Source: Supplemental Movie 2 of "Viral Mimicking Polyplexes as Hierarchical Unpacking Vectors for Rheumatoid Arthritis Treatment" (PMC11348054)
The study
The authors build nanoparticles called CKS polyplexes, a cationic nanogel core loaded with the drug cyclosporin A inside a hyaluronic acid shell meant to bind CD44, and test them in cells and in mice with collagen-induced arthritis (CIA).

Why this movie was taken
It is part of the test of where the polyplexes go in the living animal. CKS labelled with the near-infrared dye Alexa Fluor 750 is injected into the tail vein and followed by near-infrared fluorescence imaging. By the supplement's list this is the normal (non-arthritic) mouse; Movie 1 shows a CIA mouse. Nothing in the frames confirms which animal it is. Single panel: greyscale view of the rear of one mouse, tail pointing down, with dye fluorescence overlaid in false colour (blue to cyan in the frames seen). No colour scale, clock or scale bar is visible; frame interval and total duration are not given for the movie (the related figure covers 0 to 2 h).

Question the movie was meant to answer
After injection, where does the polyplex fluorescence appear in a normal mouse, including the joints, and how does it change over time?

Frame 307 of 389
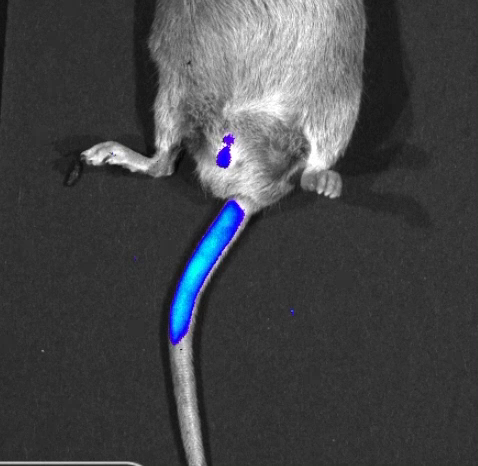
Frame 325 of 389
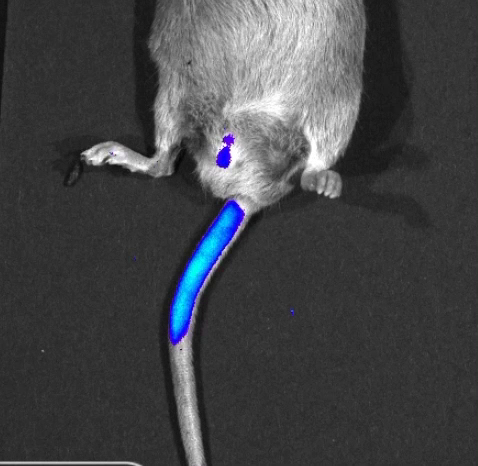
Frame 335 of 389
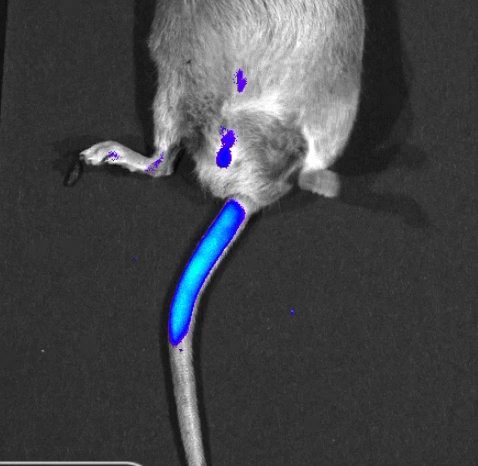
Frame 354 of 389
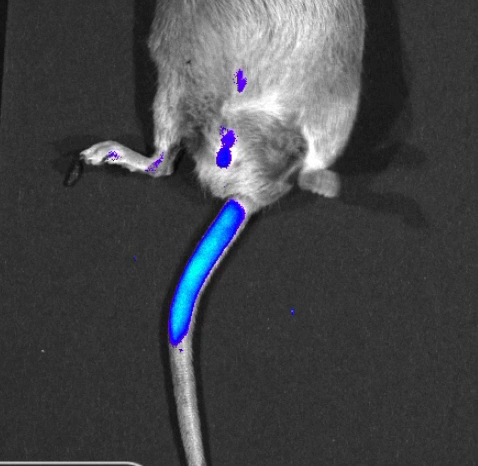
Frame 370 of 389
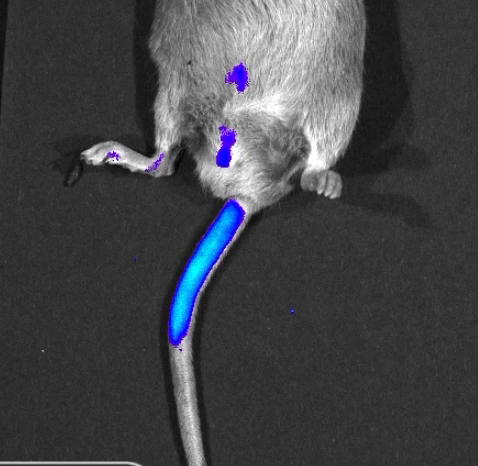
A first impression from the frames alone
A midline trunk focus appears late and more than doubles in one exposure while the tail dims slightly. Seen in frames: no trunk signal through 325, a small patch at 335, and a larger, stronger patch by 370, with little matching gain in perineum, paw or ankle. A global gain change fits poorly. Established: intact particles of this class are generally too large for kidney filtration. Inference: if this is the belly side, the place and abrupt growth fit a bladder filling with shed dye or small fragments, which would mean partial disassembly in the body. Gut, skin blood or altered reflection from fur remain possible.

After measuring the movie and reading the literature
Late faint trunk glow, organ unknown
In one normal mouse given dye-labelled drug particles, a faint patch appeared near the midline of the trunk about an hour later and was larger at two hours; it could be dye reaching the bladder or gut, but it barely passes the display cut-off, the one arthritic mouse filmed lacked it, and no test identified the organ.

No test available here can name the organ, and the only other animal came out against a general rule: the patch is present in 1 of 1 normal mouse and 0 of 1 CIA mouse. No bladder, bowel or urine was collected, and no free-dye or uninjected mouse is shown.

What is seen is real but faint. The movie holds 14 exposures, each repeated for about 27 frames. The trunk shows nothing above the display floor in 12 of 14, then 180 coloured pixels and then 456. The area grows 2.5-fold, but the estimated intensity rises only about 8%, just above the cut-off. Figure 5a labels these two states 1 h and 2 h, with no patch at 40 min, so a single exposure step is an hour and growth is not shown to be abrupt.

The two steps differ. At onset the perineum, foot and tail rise as well, and one fixed stage speck grows slightly, so a general rise crossing the floor contributes. From 1 h to 2 h the trunk rises alone. Perineum and foot are flat or lower, the bright tail core shrinks 17%, both stage specks keep their area, and the body moves under a pixel. A local source in this mouse is well supported for that step.

Bladder is my leading guess at about 40%. The patch is near the midline and headward of the perineum, and kidneys are the brightest organs ex vivo at 2 h. Against it stand the negative CIA mouse, the irregular outline, the late timing compared with free dye, which can reach bladder within 15 minutes, and an unstated body orientation; belly-up is inferred. Gut is close behind at about 30%.

Disassembly is a further step and less likely, about 8%. Unbound dye in the dose would look the same. In the paper's own Figure 2c, particles stay near 145 nm at pH 7.4 and break to about 33 nm only with peroxide at pH 5.5, still large for ordinary filtration.

The nearest paper opened, PMC11398103, finds HA-coated chitosan polyplexes in kidney and gallbladder and free dye in bladder; PMC10059031 shows that fluorescent labels can overstate kidney signal. What remains new is only an uncommented patch that the source already prints in Figure 5a. It is a caution, not a finding: this fluorescence should not be equated with intact CKS until urine and bowel are examined and the dye is sized.

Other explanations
1. Gut (bile-excreted dye or moving food residue), about 30%. For: labelled liver at 2 h, irregular sideways growth, gallbladder signal with HA-coated chitosan polyplexes. Against: early for bile dye in low bowel (established knowledge); one study reports minimal NIR diet background (abstract).
2. Slow diffuse blood or tissue rise crossing the floor, about 22%, and certainly part of the 40 min to 1 h onset (perineum, foot, tail rise too). Against as the whole: only the trunk rises from 1 h to 2 h.
3. Fur reflection, breathing or a urine drop on fur, about 8%. Exposure 13's photograph is blurred, but sharp exposure 14 has the larger patch and blurred 7 and 9 have none. A surface urine drop is not excluded.
4. Global gain increase: rejected for the last step (tail and perineum do not rise, stage specks keep area); a small contribution to the earlier step is not excluded (one speck 28 to 36 px).

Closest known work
Nearest opened: PMC11398103 (passages). HA-coated and bare chitosan siRNA polyplexes accumulate in mouse kidney and gallbladder; free DY647 goes to bladder. Same: HA-coated cationic polyplex, kidney signal, dye to bladder. Differs: chitosan/siRNA; no late trunk patch in the passages read. What is left as new is only the unexplained patch with CKS in one normal mouse, which the source figure already prints.
PMC10059031 (passages): dual-labelled PEG-PLA particles; fluorescence over-reports kidney relative to radioactivity. Differs: polymer, 24 h end point.
PMC3120766 (passages): free NIR fluorophore in bladder within 15 min; nanoparticles favour liver over kidney. Differs: not a polyplex.
PMC7762536 (passages): 22-48 kDa PEG hyperbranched polymers, with and without disulphide links, followed in rats with urine collected and sized. Same idea of renal elimination; differs in size, label and species.
PMC5612701 and PMC10075996 (abstracts only): diet background in NIR imaging.

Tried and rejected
Gain increase for the last step: rejected by tail, perineum and stage specks. First speck boxes missed the specks; repeated with corrected boxes. Drift: under 1 px. Breathing blur as cause: rejected. Abrupt growth: not supported, the step is 1 h to 2 h. First trunk box overlapped the perineum; redone. Matching patch in CIA movie: 0 of 1. Supplement drawings: not viewable.

